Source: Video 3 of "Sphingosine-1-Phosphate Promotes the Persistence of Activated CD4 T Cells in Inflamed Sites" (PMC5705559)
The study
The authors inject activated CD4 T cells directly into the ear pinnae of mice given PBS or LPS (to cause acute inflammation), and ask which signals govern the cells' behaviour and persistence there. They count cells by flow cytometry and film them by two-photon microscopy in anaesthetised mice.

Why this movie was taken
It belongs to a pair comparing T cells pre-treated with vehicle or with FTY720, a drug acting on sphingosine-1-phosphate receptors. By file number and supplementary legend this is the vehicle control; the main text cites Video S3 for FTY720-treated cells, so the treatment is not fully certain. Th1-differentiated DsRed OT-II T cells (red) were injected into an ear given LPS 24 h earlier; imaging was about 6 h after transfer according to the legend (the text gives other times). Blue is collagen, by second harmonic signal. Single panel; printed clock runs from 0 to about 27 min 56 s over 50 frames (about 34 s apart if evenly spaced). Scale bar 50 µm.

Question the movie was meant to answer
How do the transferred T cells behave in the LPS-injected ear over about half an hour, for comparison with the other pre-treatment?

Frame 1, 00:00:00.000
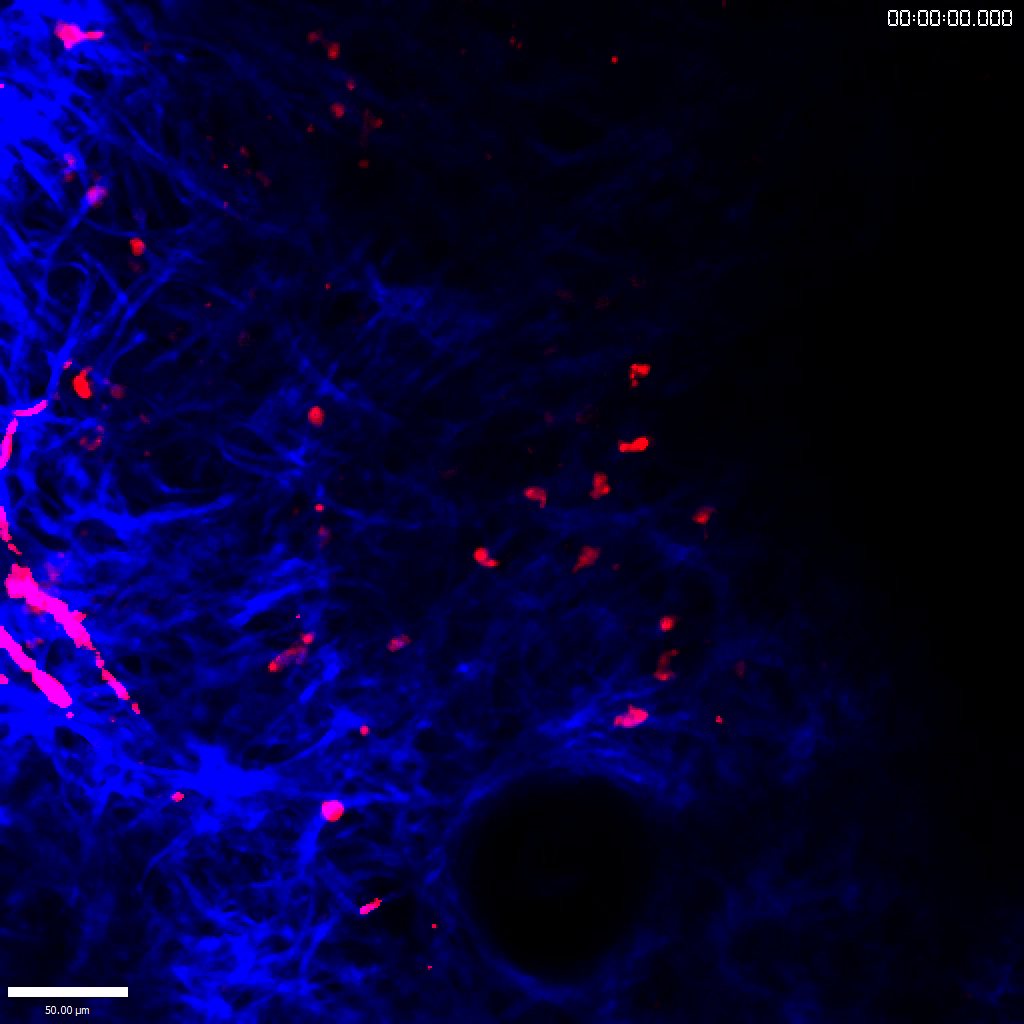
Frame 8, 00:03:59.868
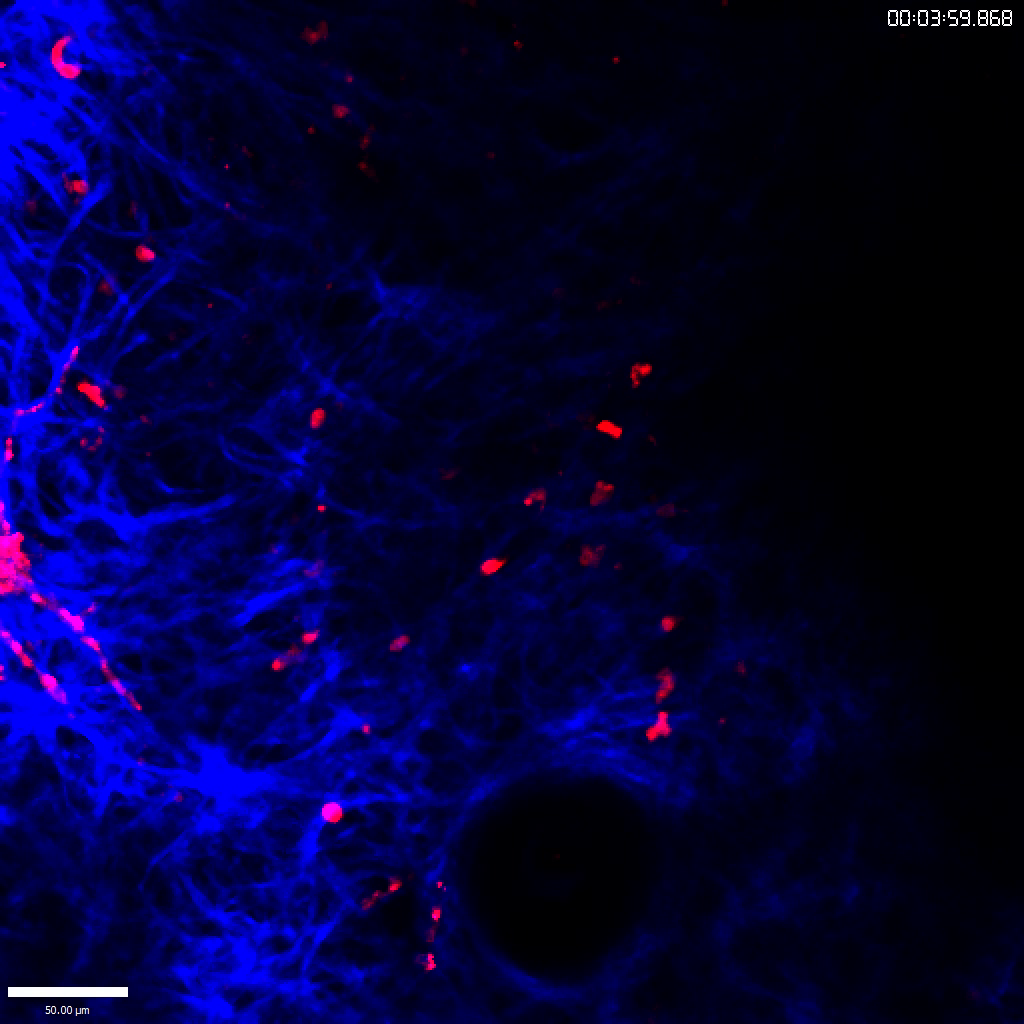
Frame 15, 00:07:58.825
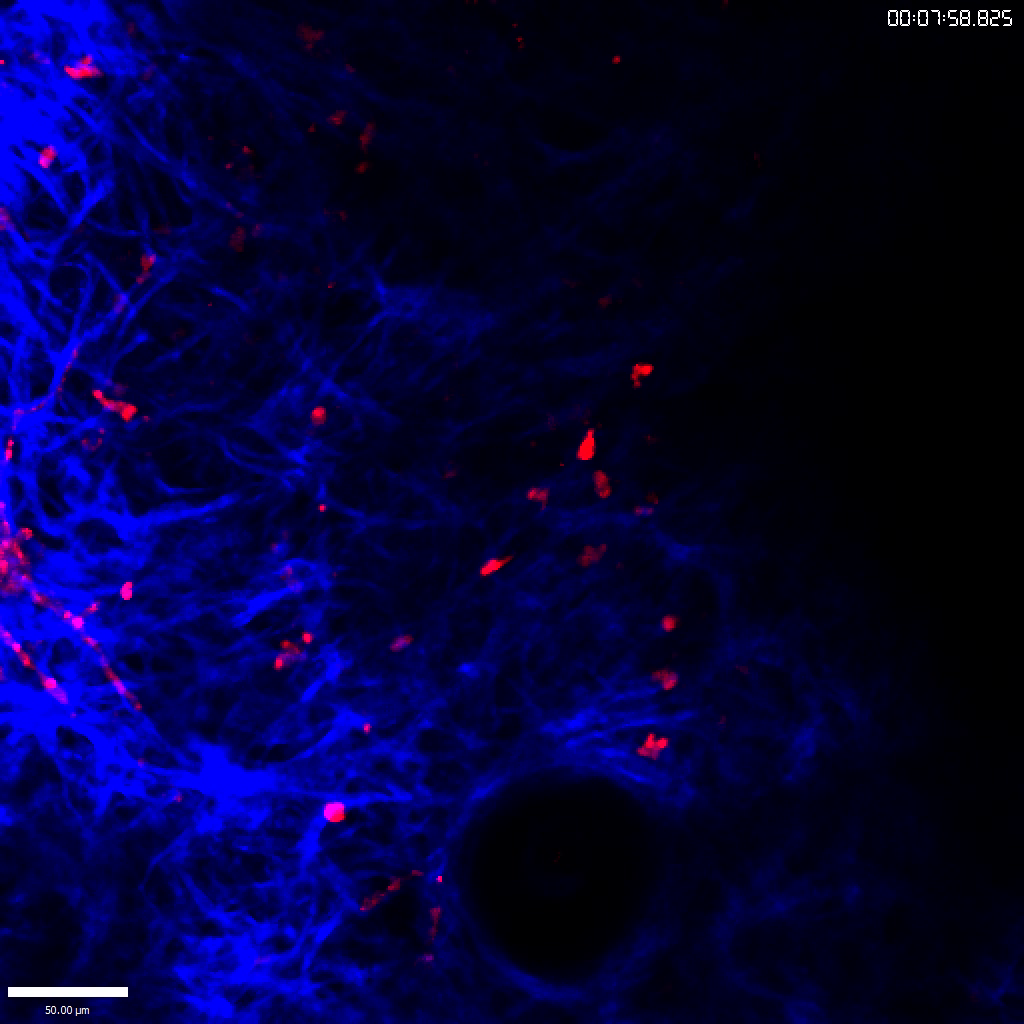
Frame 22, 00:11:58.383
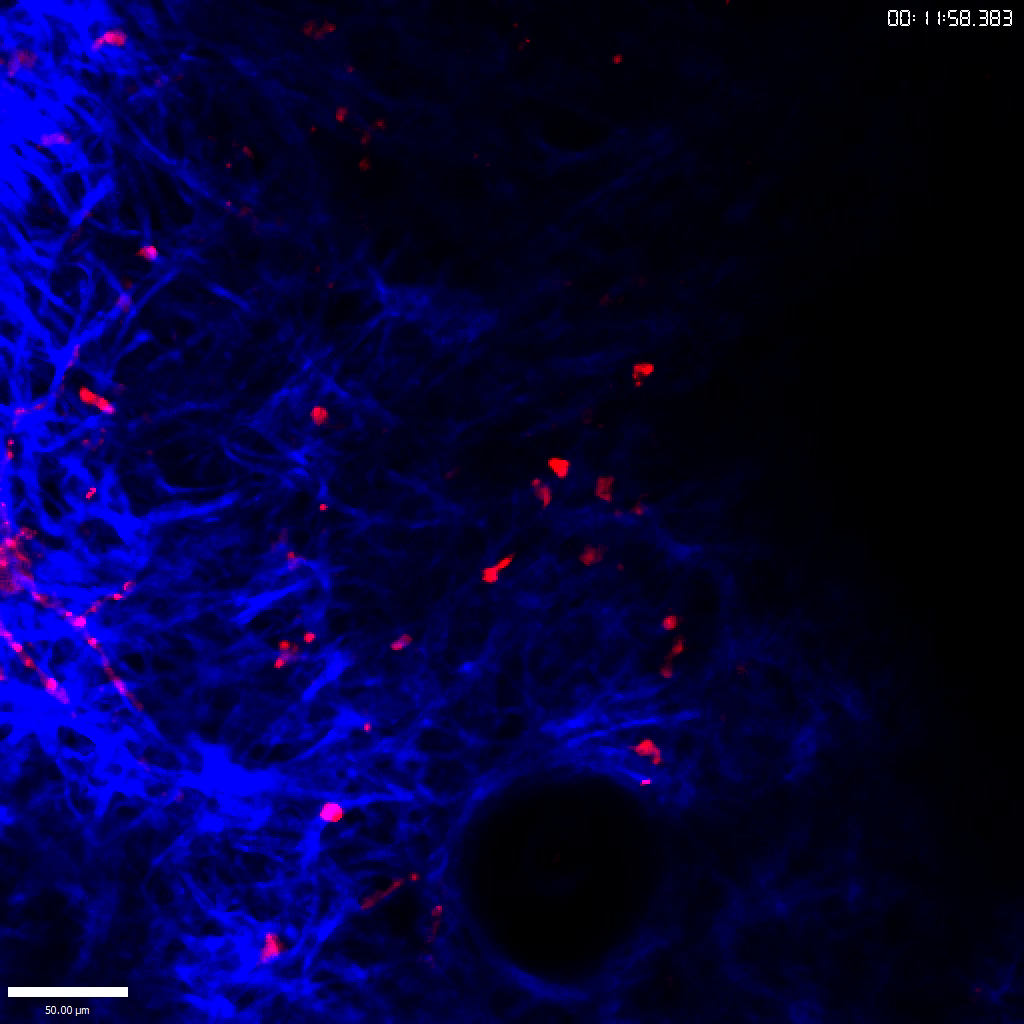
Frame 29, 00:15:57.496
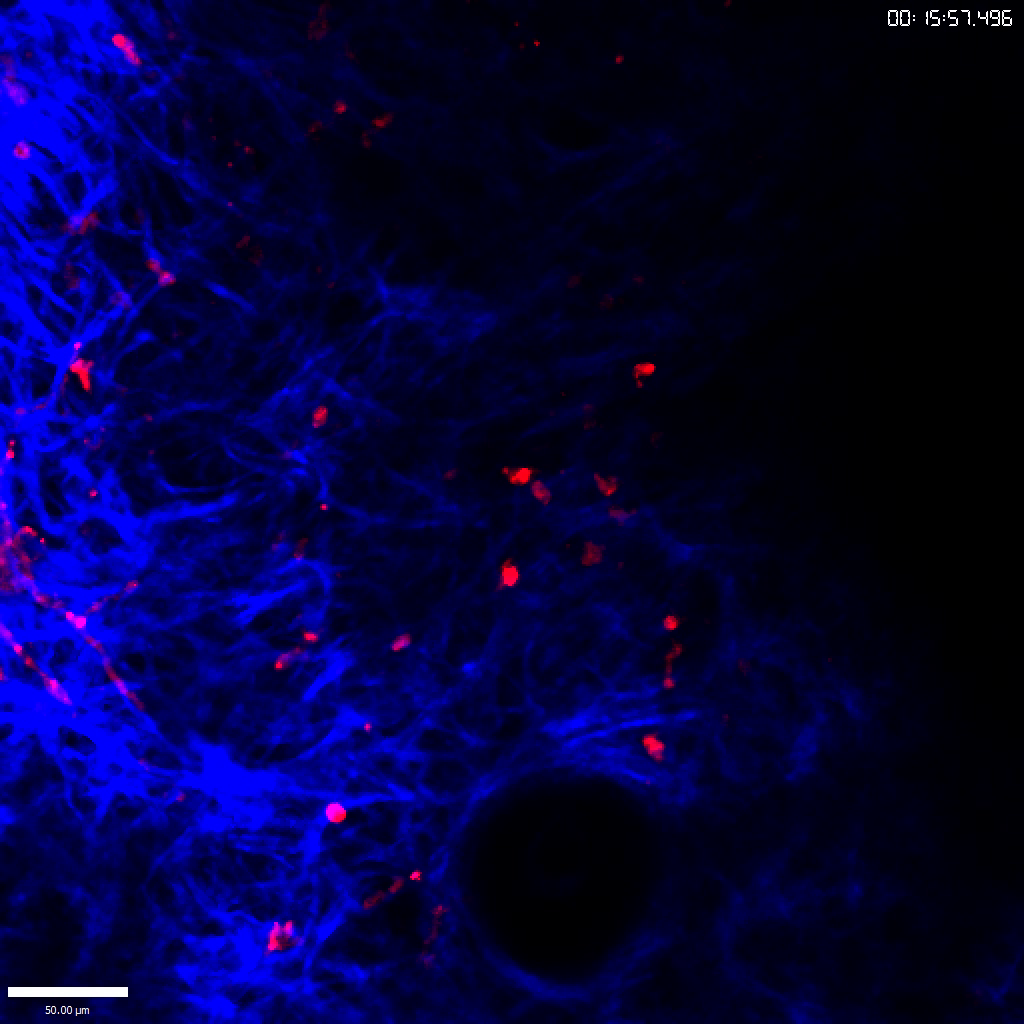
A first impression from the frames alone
Fixed strands flare once in a staggered order, then break irreversibly into beads. The thick trunks are saturated at the first frame. The thin upper end and the two segments beside the follicle brighten in frames 2-3, the near-vertical follicle segment slightly later than its neighbour, and the side-branch tip only brightens around frames 9-15. Each site then fades to a row of dots that keeps its place to the end, and no bleached part is seen to flare again. A one-way, site-by-site rise and fall in both channels, while T cells and collagen hold steady, argues against focus or power change and against bleaching alone. Candidates are laser-driven photoproducts in pigment (dermal melanocytes) or in haemoglobin of stalled erythrocytes in a capillary, in which case the beads could be single cells, or damage-type beading of nerve fibres. Identity is a guess. If it is photodamage, it would be a local injury stimulus during the filming of T-cell behaviour.

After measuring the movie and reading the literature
Fixed skin strands flare, probably from laser light
In one movie of mouse ear skin, fixed branching strands that are not T cells light up part by part in two colour channels and then fade to a dim, lasting glow, most likely because the imaging laser alters a light-absorbing material such as pigment or blood, although that cause was not tested.

Untested first: no dark interval, power series, spectrum, label or raw z-stack exists here, so the laser as cause and the identity of the material are inferred. Injury and any T-cell response were not tested.

The movie was made to show DsRed T cells moving in an inflamed ear. Its brightest early objects are instead fixed branching strands running from a granular mass at the collagen edge, and two short strands beside a follicle. I cut six strands into 36 segments. Eighteen were clipped from frame 1, so only their fall can be seen. Of 16 that began dark, 14 flared, and 12 ended brighter than they began. In all, 33 of 36 faded below 60% of peak. Decay took about 1.5-2.7 minutes (approximate because of clipping). The flare is also in the collagen channel, by 75-101 levels against 5 in T-cell pixels.

The order is staggered. Follicle strands peak at frames 2-6; on the side branch the tip lights at frame 9 and the gap behind it only at frame 21.

Several measurements go against the first reading or mine. Five of 36 segments re-ignited. Red and blue correlate above 0.3 in only 27 of 36, and negatively in four. Two dark-start segments kept no residue. One small control object dimmed from 57 to 32. Blue rises about 10% around the side branch and collagen correlation falls, so slow focus change may add to its lasting appearance. Bead formation cannot be told from the lifting of saturation.

In Video 1, a PBS ear, 12 of 12 first-frame multi-channel patches fell by more than half within a few frames; because they were chosen for being bright, some fall is expected, and a clear rise was not seen. Video 2 had no patches, and Video 4 two that did not fall early. Neither shows comparable strands, so this is weak evidence of absence.

The best account is laser conversion of an endogenous absorber into luminescent products that are then consumed. Pigment is the leading absorber: black mice, a dendrite-like outline, and a report that dark melanocytes are the most easily photodamaged (PMC6901595). Haem is the main rival, helped by the red LPS dermis.

The source paper's imaging figures (3, 7), legends and searched text do not mention it. The nearest opened paper, PMC4208781, reports scanning-induced fluorescence in several tissues. What remains is a further case with a flare-and-fade course, useful mainly as a caution.

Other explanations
(a) Focus or z drift, about 9%. For: x drift about 4 px, blue near the side branch up about 10%, local collagen correlation falling 0.94 to 0.83, and a late y shift of 1.7 px at frame 50; so part of the side branch's lasting appearance could be focus. Against: minutes-long saturating flares peaking at different frames in one neighbourhood, and most of the drift comes after the early flares.
(b) Simple bleaching of an existing fluorophore, about 4% as the whole story. For: 18 of 36 segments only show the fall, as does Video 1. Against: 14 of 16 dark-start segments rise first.
(c) Red cells in stalled capillaries or leaked blood, about 18% (a form of the laser account). For: branching strands, separated spots, very red dermis in LPS H&E. Against: patchy, non-tubular sites in the PBS ear.
(d) Nerve beading after injury, about 5%. For: varicose look. Against: spots mostly keep position; no label.
(e) Dying DsRed cells or moving T cells, about 3%. Against: blue co-signal far above T-cell pixels, fixed shape.
(f) Display or encoding fault, about 2%. Against: confined sites and even frame-to-frame change, 1.8-2.2.

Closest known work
Nearest: PMC4208781 (opened by passages). Repeated multiphoton scanning makes bright local endogenous fluorescence in brain in vivo and in sections, also skin, muscle and tendon; stable compounds; interpreted as photodamage. Same: unlabelled spots become luminescent during scanning and a residue stays. Differs: signal there accumulates; here it flares, fades within minutes and follows fixed branching structures.
PMC6901595 (opened by passages): dark pigmented eye melanocytes are the most susceptible to two-photon photodamage even at low power; supports pigment, but fixed tissue and no flare kinetics in the passages read.
PMC10939229 (opened by passages): new fluorescence in overexposed chicken breast, growing and spreading with bubbles.
PMC10002570 (opened by passages): UVA changes synthetic melanin fluorescence lifetimes; no imaging-time flare.
PMC3581585 and PMC6718468, opened by passages: ear or immune imaging; nothing on pigment flares.
Left as new: the site-by-site flare-and-fade along strands in the ear. From memory only: albino mice are often chosen for ear imaging because pigment burns.

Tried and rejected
Global intensity or power change: strand flares run while the T-cell field and one round cell change little. Repeated or spliced frames: none indicated. Tissue displaced by a bubble: collagen shifts 0.6 px or less through frame 35, gaps stay in place. Simple outward creep: not so on the side branch. Bead formation: not separable from lifting of saturation. No-reflare claim: failed, 5 of 36. Unmasked Video 1 counts (1,246 to about 720) included clock and scale bar and are replaced by masked counts. T-cell response to the flare: not measured. Searches found no closer match.

